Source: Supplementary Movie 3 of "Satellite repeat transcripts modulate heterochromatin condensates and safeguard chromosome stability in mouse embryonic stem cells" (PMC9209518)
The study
The authors follow chromocenters, the nuclear bodies where constitutive heterochromatin of different chromosomes clusters, in live mouse embryonic stem cells (E14Tg2a line), and test what RNA transcribed from major satellite repeats (MSR) does to them.

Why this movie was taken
It is part of the basic description of chromocenters in cells without RNA depletion. Doxycycline induces TALE-MSR-mClover, a fluorescent protein that binds MSR DNA and so labels chromocenters (white on black). Spinning disk confocal z-stacks are shown as three cross-sections: top left x-y, top right y-z, bottom left another vertical section (called y-z in the legend, probably x-z). Crosshair lines mark the section position; the bottom-right quadrant is empty. Scale bar 5 µm. The legend gives 40 frames, 30 s apart (20 min), but the printed clock seems to advance only about 1 s per frame, so real timing is unsure.

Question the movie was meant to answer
How do the shape, position and mutual arrangement of labelled chromocenters behave over time in three dimensions?

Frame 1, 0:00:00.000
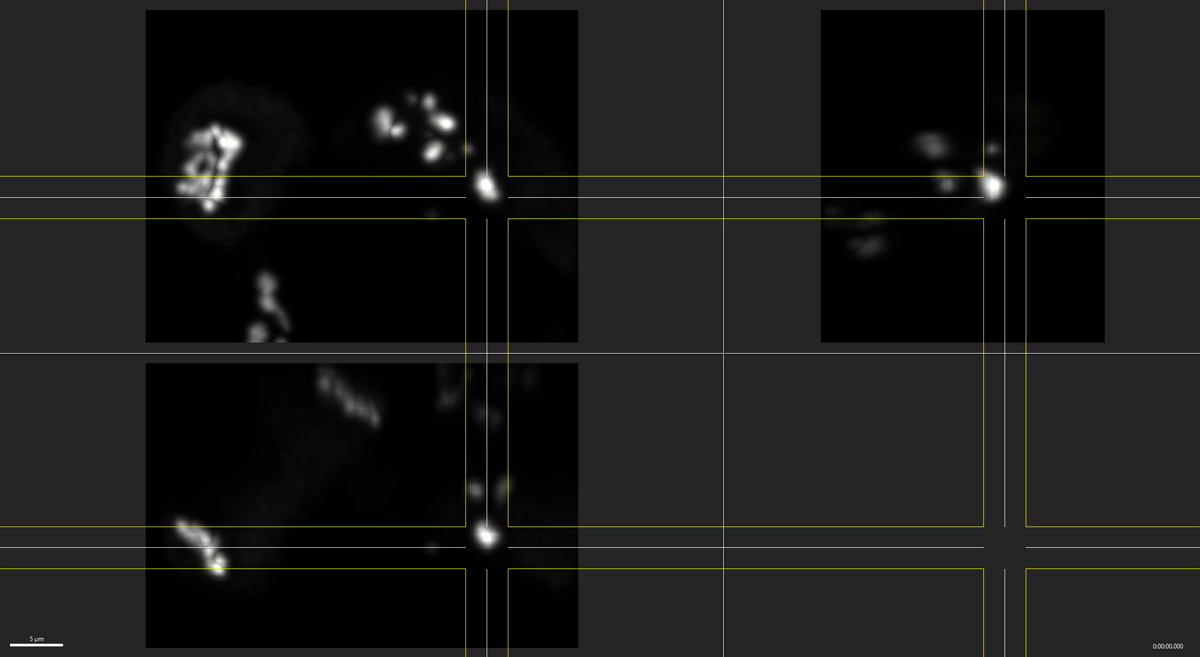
In mouse cells, major satellite DNA sits next to the centromeres of nearly all chromosomes, and in interphase these regions from different chromosomes cluster into chromocenters, compact bodies rich in H3K9me3 and HP1. TALE-MSR-mClover binds the satellite DNA itself, so it can follow this chromatin even when chromosomes condense. The study asks whether satellite RNA affects chromocenters. These cells keep their RNA, so they supply the baseline for shape, movement and contacts.

The field holds cells in different states. One nucleus, including the chromocenter at the crosshair, appears to be in interphase: it has separate, compact foci of unequal size at several depths, as expected if they contain different numbers of satellite arrays. Next to it, a cell is probably in telophase. Its satellite DNA forms a beaded, ring-like rosette in x-y, and the vertical section shows this as a tilted plate facing a second, parallel plate nearly 20 µm away. Mouse centromeres lie near chromosome ends and lead toward the poles, which would gather satellite DNA into two such plates. A faint haze joins the plates, probably unbound TALE filling the shared cytoplasm. It narrows midway to about 5 µm, roughly half its width near the upper plate, so a cleavage furrow has probably cut in. At the field edge, another cell has joined lobes with a thin extension, possibly touching or fusing chromocenters, but one frame cannot tell which.

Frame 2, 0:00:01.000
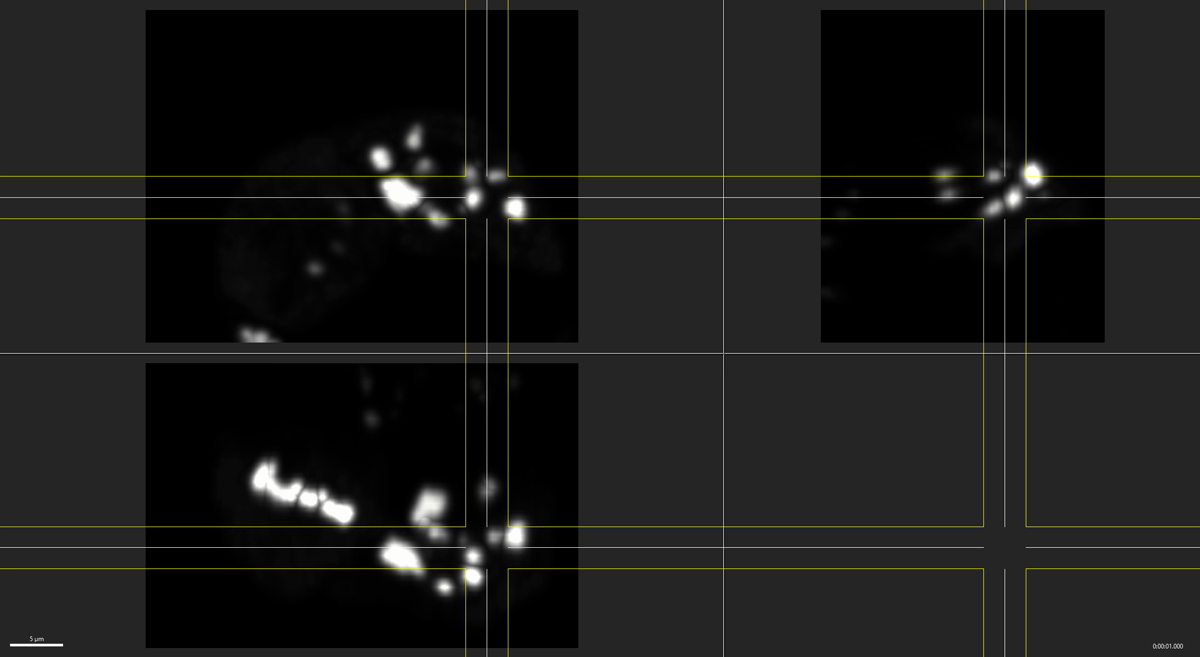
The dividing cell now looks like metaphase: a single dense bar of satellite DNA in the vertical section, inside a faint, rounded haze probably from unbound TALE. It lies roughly midway between the two plates seen before, with a similar tilt. In metaphase, opposing spindle pulls hold paired sister centromeres at the equator; once cohesin is cut, sisters separate poleward. Separated plates do not rejoin and a pinched cell does not round up again within moments, so this is not a forward step in division. More likely the opening image is a later time point shown first; a different dividing cell is less likely. The earlier telophase reading can stand, but it should not be taken as the start.

The neighbouring interphase nucleus still has discrete chromocenters, including larger, lobed bodies beside small ones. Their positions differ too much to match individually, so I would not call the larger bodies fusions. The few dim foci near the plate may be off-plate satellite DNA or blur.

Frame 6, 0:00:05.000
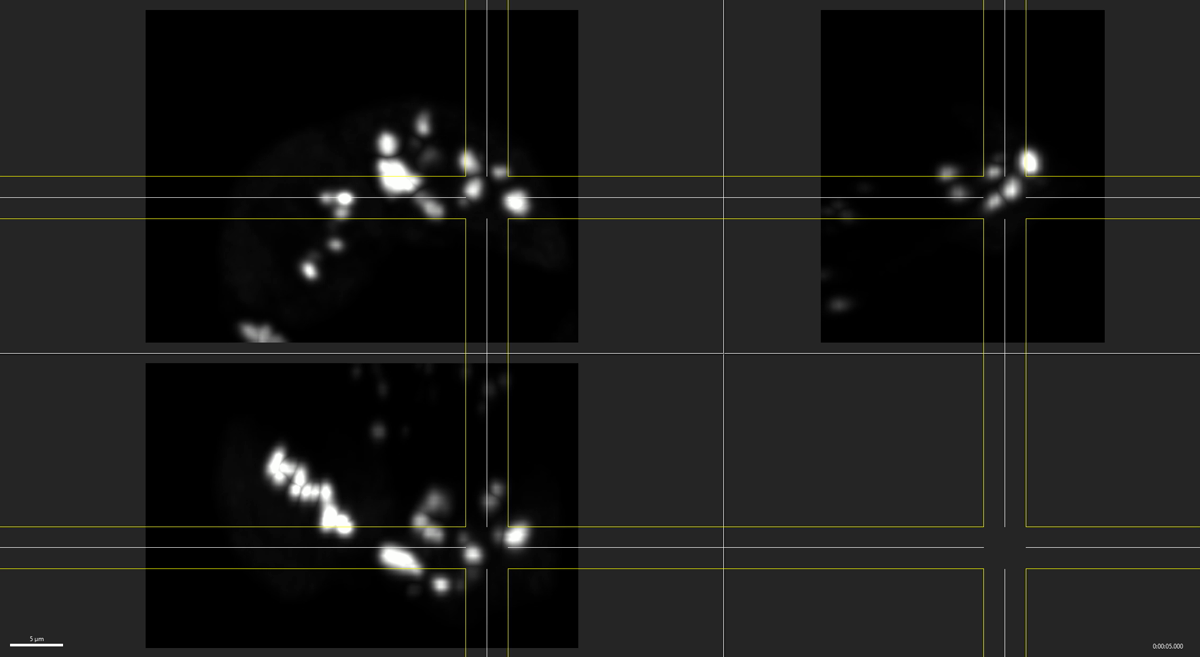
The dividing cell is still in metaphase: its satellite DNA remains one plate, so the sisters have not separated. That fits the opening two-plate image being out of sequence. The plate tilts more steeply in the vertical section, mostly in the second half of the interval, and its outline breaks into beads, probably individual centromeric clusters. Cortical dynein pulling on astral microtubules commonly rocks metaphase spindles, and chromosomes also shift along the spindle; both could contribute here, although a fixed section may be cutting a different part of the plate. Such a turn suits the legend's two minutes better than four seconds.

The x-y foci I called off-plate DNA or blur are more likely the plate's near edge: they brighten and dim as it enters and leaves that section.

In the interphase nucleus, the main chromocenters shift together by about a micron and largely keep their spacing, suggesting movement of the whole nucleus or cell, or drift. A lobed body dims and looks partly split, but it may just be leaving the section. I see no clear fusion or fission.

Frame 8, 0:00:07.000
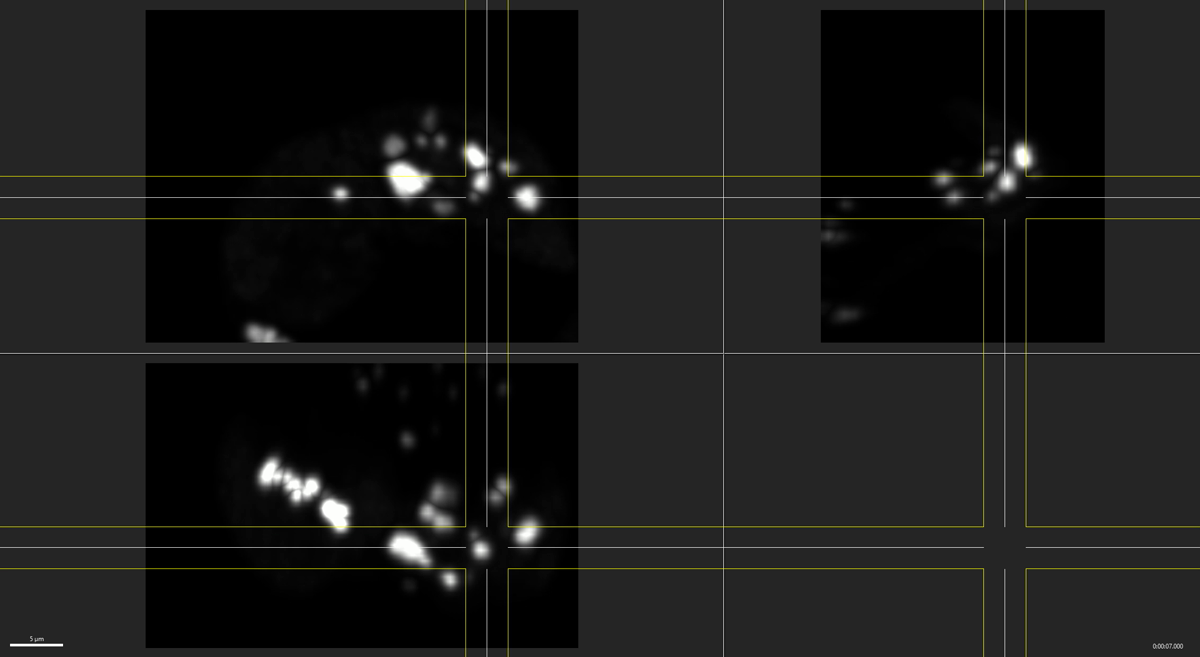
The dividing cell is still holding in metaphase, with the satellite DNA of its chromosomes in one plate and no sister separation. The plate has tilted back to a shallower angle in the vertical section, mostly late in the interval, reversing the earlier turn. This back-and-forth fits spindle rocking better than steady rotation. A gap now sets one centromere cluster apart from the rest, but it lies along the plate, whereas anaphase would open it into two parallel sheets. Clusters may be shifting within the plate or leaving the section. The plate's near-edge foci vanish from x-y and one later returns, so they are probably section-dependent.

The main interphase chromocenters again travel together, about a micron, with a slight turn. They move away from the plate, which barely shifts, so uniform stage drift cannot explain it; the nucleus or cell is probably moving. Two chromocenters near the crosshair stay close, and a lobed body brightens then fades, but neither shows clear fusion or fission.

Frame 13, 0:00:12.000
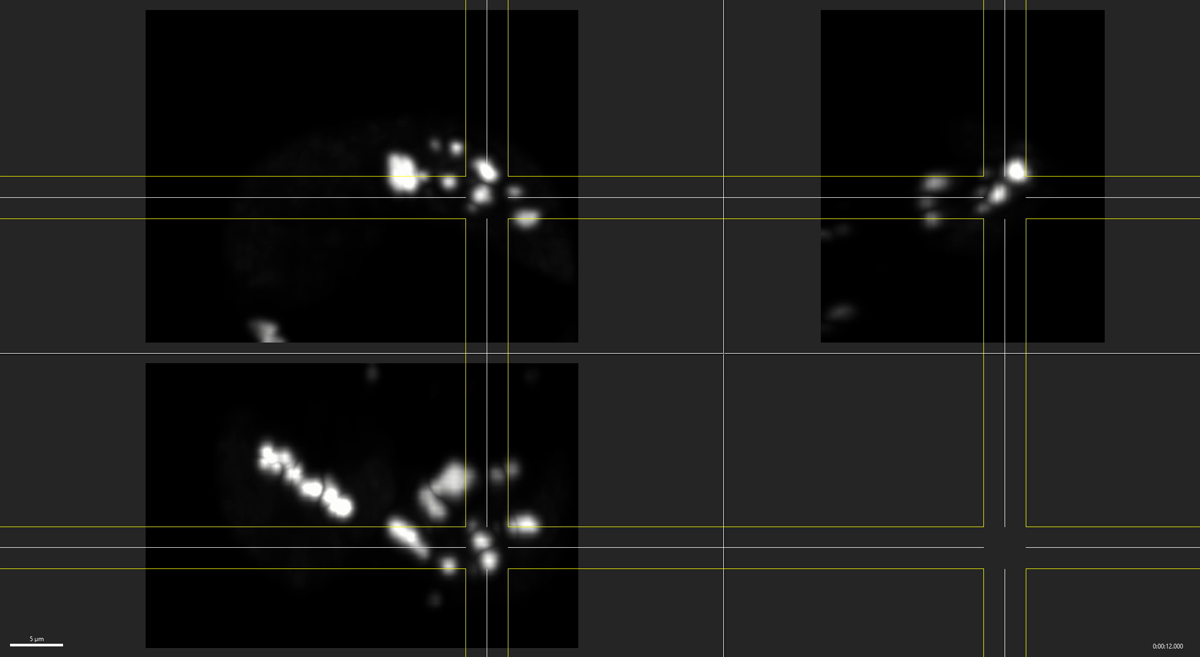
The interphase nucleus is turning and carrying its chromocenters round as a set. Across x-y, those on the far side of the large lobed body from the dividing cell swing round it by roughly 10–15°, gradually and in one direction, while that body barely moves. This coordinated turn fits rotation of the nucleus or cell better than independent wandering, perhaps driven by cytoskeletal forces, though the movie does not show its cause. The pair near the crosshair stays close but distinct. A second focus appears beside the crosshair in the vertical section, and a large body deeper in that section brightens abruptly at the end. Rotation could bring existing chromocenters into the section, so neither shows fission or fusion.

The dividing cell remains in metaphase: its plate steepens, then returns to its earlier tilt, again like spindle rocking. The gap between centromere clusters has closed into an almost continuous beaded row, so it was not sister separation. Clusters either shifted within the plate or re-entered the section.

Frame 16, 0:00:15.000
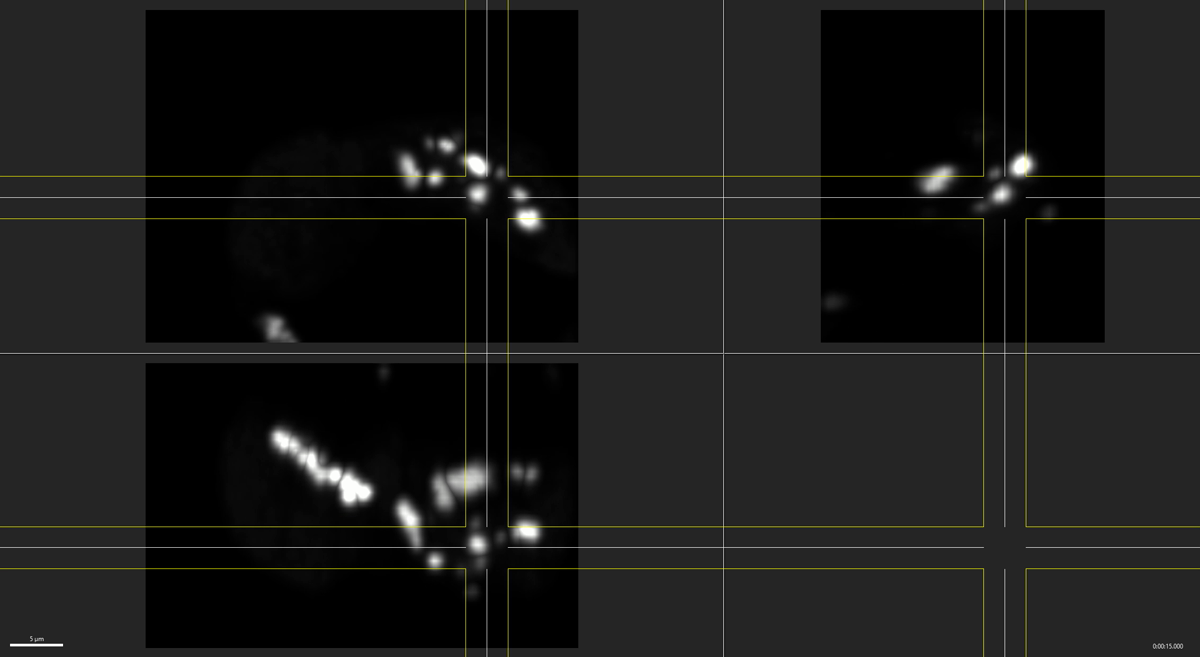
The interphase nucleus keeps turning, and the rotation is now clear in depth. In the vertical section, chromocenters on its upper side shift away from the dividing cell, those on its lower side shift toward it, and the flanks move in opposite vertical directions. Elongated bodies swing the same way, as expected if chromocenters ride with the nucleus or whole cell rather than wandering separately. This supports the rotation reading. One partner of the crosshair pair fades from the vertical section but persists in x-y and y-z, so it left the section rather than fusing. The deep body in y-z likewise probably elongates as rotation carries it into the section.

The dividing cell remains in metaphase. Its plate advances about 2 µm, mostly perpendicular to itself, in an early and a late step, with little net tilt. Signals from other cells shift about half as far sideways, so drift or colony movement may contribute; the spindle or cell may supply the rest. The beads rearrange, but no second plate separates.

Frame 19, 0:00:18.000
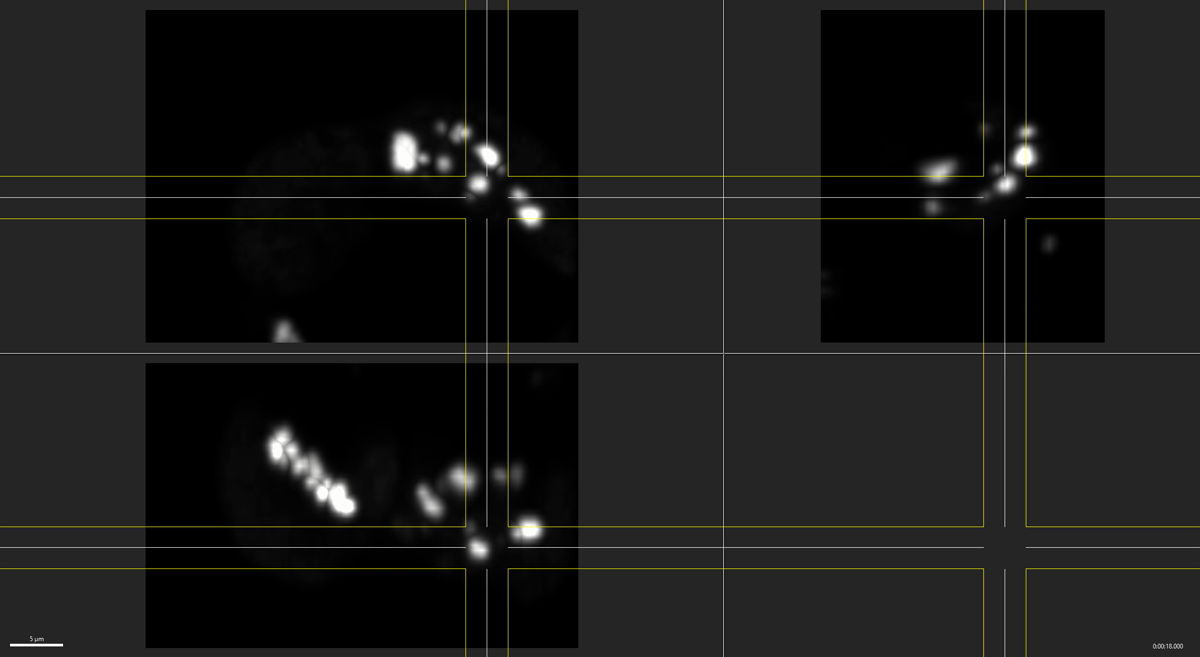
The interphase nucleus is still carrying its chromocenters round together, now mostly within the x-y plane. The two bright bodies beside the crosshair keep their spacing of nearly 3 µm while the line between them turns by roughly 15–20°. Those nearest the dividing cell move more than those on the far side, so turning is combined with translation. Another cell's satellite signal shifts the opposite way, arguing against uniform drift. The elongated body leaves the vertical section but becomes large and bright in x-y, probably because more of it enters that plane; this is not growth or fusion. Upper bodies in the vertical section edge back toward the dividing cell while lower ones barely move, so the earlier rotation in depth has paused or partly reversed. On the side away from the dividing cell, a small chromocenter lies only about 2 µm from a larger one, and signal between them has begun to rise: a contact may be forming.

The dividing cell's plate rocks shallower, then steepens abruptly. It ends broader, with beads side by side in places. This could be sister centromeres under tension, a changed cut through the plate, or the start of separation, but two distinct sheets have not formed, so I still call it metaphase.

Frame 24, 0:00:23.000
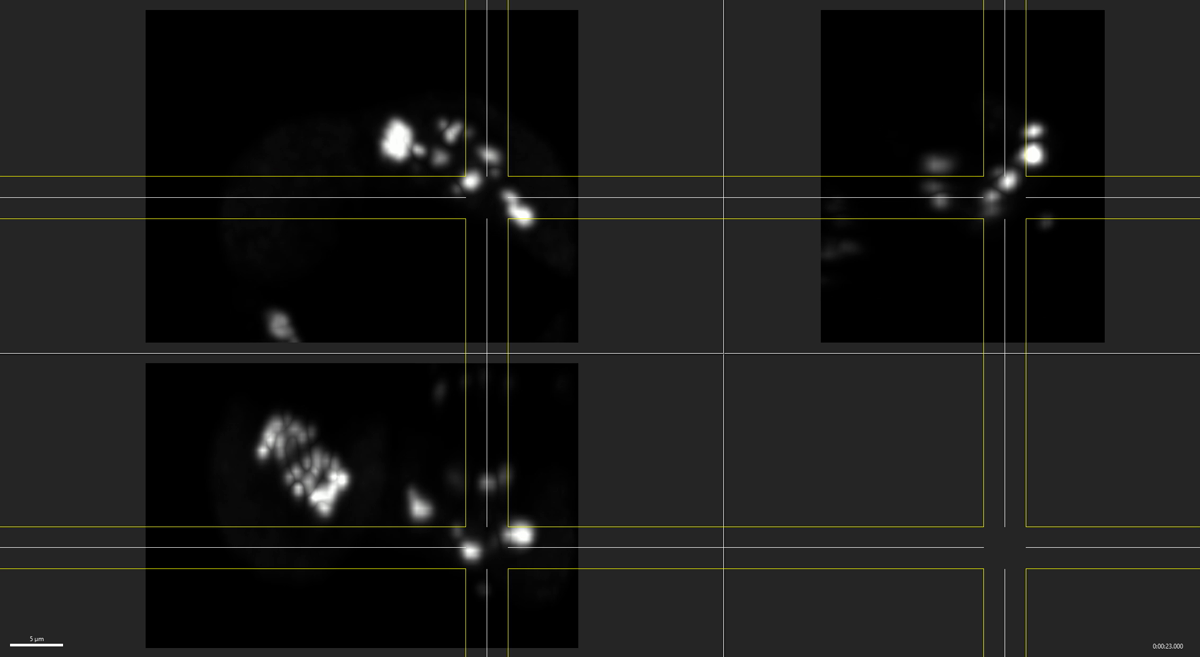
The dividing cell has probably just entered anaphase. After a long hold as a narrow plate that loosens slightly, its satellite DNA broadens abruptly at the end from about 2.5 µm to roughly 4 µm, perpendicular to the plate, while largely keeping its tilt and length. The coarse beads break into many finer, dimmer ones spread toward both faces. That is what separase cutting centromeric cohesin would produce: sister centromeres, and their satellite arrays, suddenly free to move toward opposite poles. The broader plate I noted last time was therefore probably not yet separation. A plate turning its face toward the section could also look wider, so two clear sheets are still needed. Opening by about 2 µm is plausible in 30 s, not in 1 s, which supports the legend's timing.

The interphase chromocenters shift together by a micron or less toward the dividing cell, with their arrangement largely preserved. One contact does change. The small chromocenter and the larger one on the far side stay about 2 µm apart, but the dark gap between them fills until only a shallow dip remains. A bridge of satellite chromatin may now link them, though blur between closely apposed bodies could add to it. Others fade or flicker at section edges, and none clearly splits.

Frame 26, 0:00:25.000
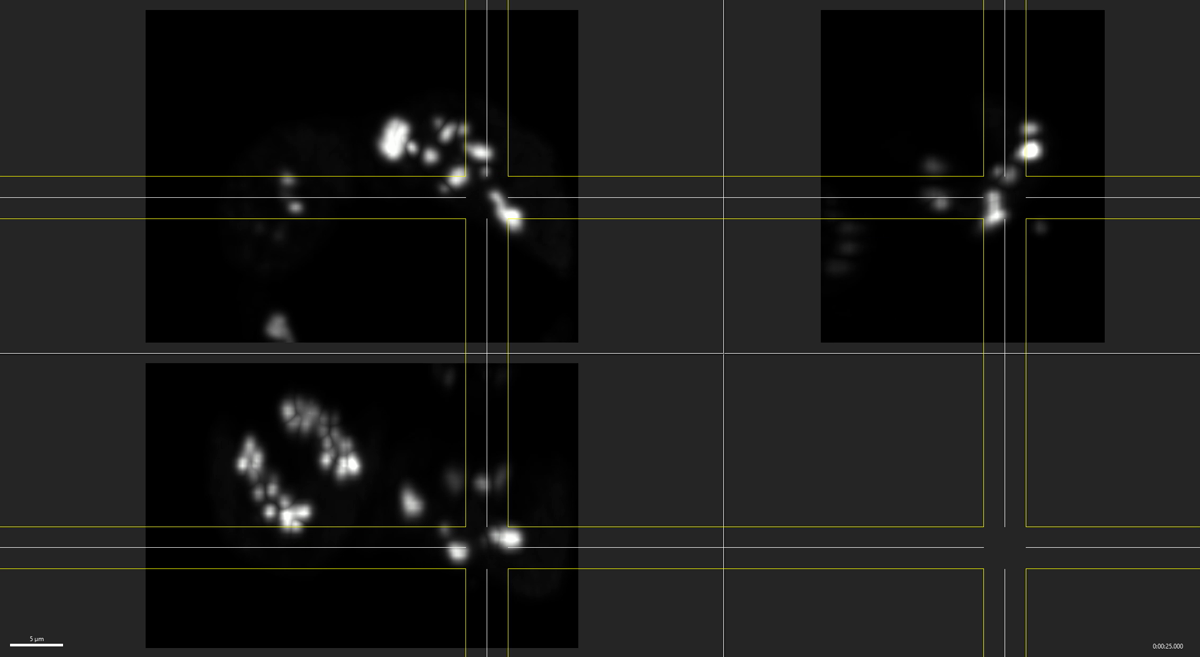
The dividing cell is now clearly in anaphase: its sister centromeres have parted into two parallel beaded sheets, which confirms last note's reading and rules out a single plate turning its face to the section. Satellite arrays first open a central gap, with the sheets roughly 4 µm apart, then separate to about 6–7 µm, keeping the metaphase tilt. Kinetochore microtubules shortening toward the poles, probably with spindle elongation, would drive this. Opening by about 2 µm per frame suits known anaphase speeds at 30 s per frame, but not at 1 s. The lower sheet has moved far enough to touch the x-y section, where dim foci appear. Further travel could give the opening frame's rosette, supporting that frame as a later time point.

In the interphase nucleus, chromocenters near the crosshair shift about 1 µm toward the dividing cell, while the large lobed body barely moves. The nearer of them closes on that body by up to a micron, which a rigid turn around it would not do; the nucleus may be deforming, or bodies may be tilting through the section. The small and larger chromocenters on the far side remain joined by a bridge and together form a body about 4 µm long, which also brightens in y-z as it shifts into that section.

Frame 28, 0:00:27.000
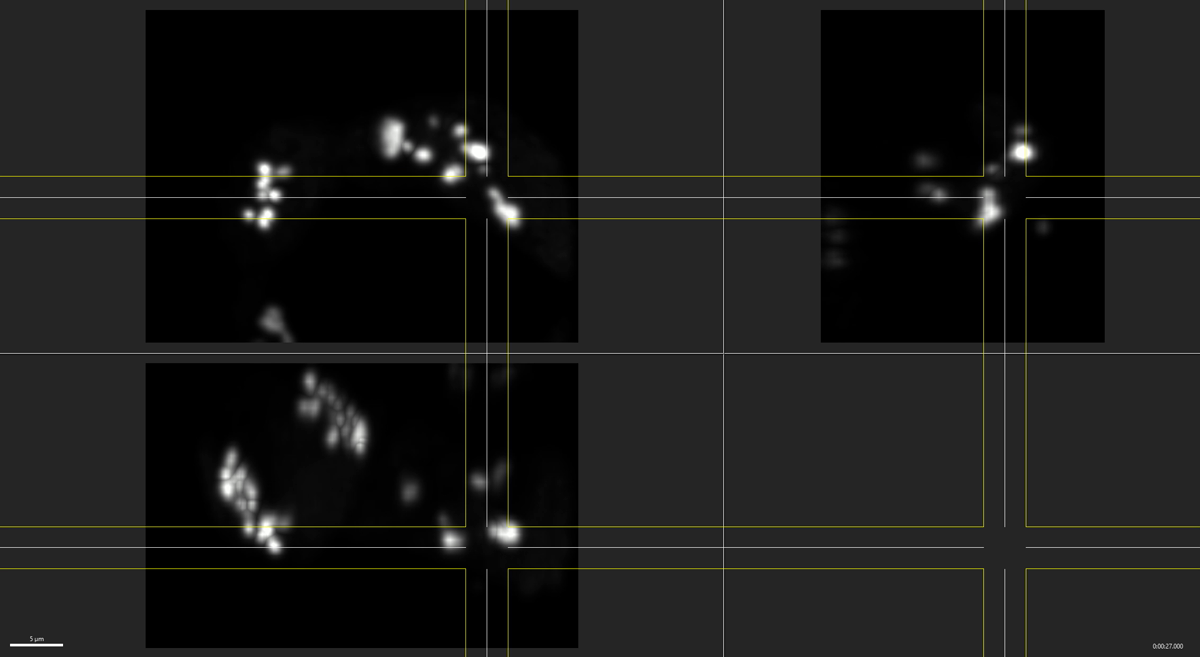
The dividing cell is carrying its two sets of centromeres further toward the poles. The sister sheets separate steadily by about 2 µm per frame, from roughly 7 to 11 µm, and both move, as expected if both halves of the spindle are pulling. Mouse metaphase spindles are typically around 10–12 µm long, so shortening of kinetochore microtubules alone would not readily produce this gap. Spindle elongation, with midzone microtubules sliding apart, is probably contributing (anaphase B). The sheets also steepen slightly together, perhaps because the whole spindle turns. Satellite arrays from the lower sheet now cross the x-y section as a bright, irregular cluster, where only dim foci were seen before. It is not yet the opening rosette, but is heading that way.

The interphase chromocenters mostly shift together by up to a micron in depth and slightly toward the dividing cell. The large lobed body and the elongated body dim, probably because they are leaving their sections; nothing shows dissolution. The small and larger chromocenters on the far side keep their bridge and travel as one dumbbell, still about 2.5 µm between centres, so they are in contact but not yet a single compact body.

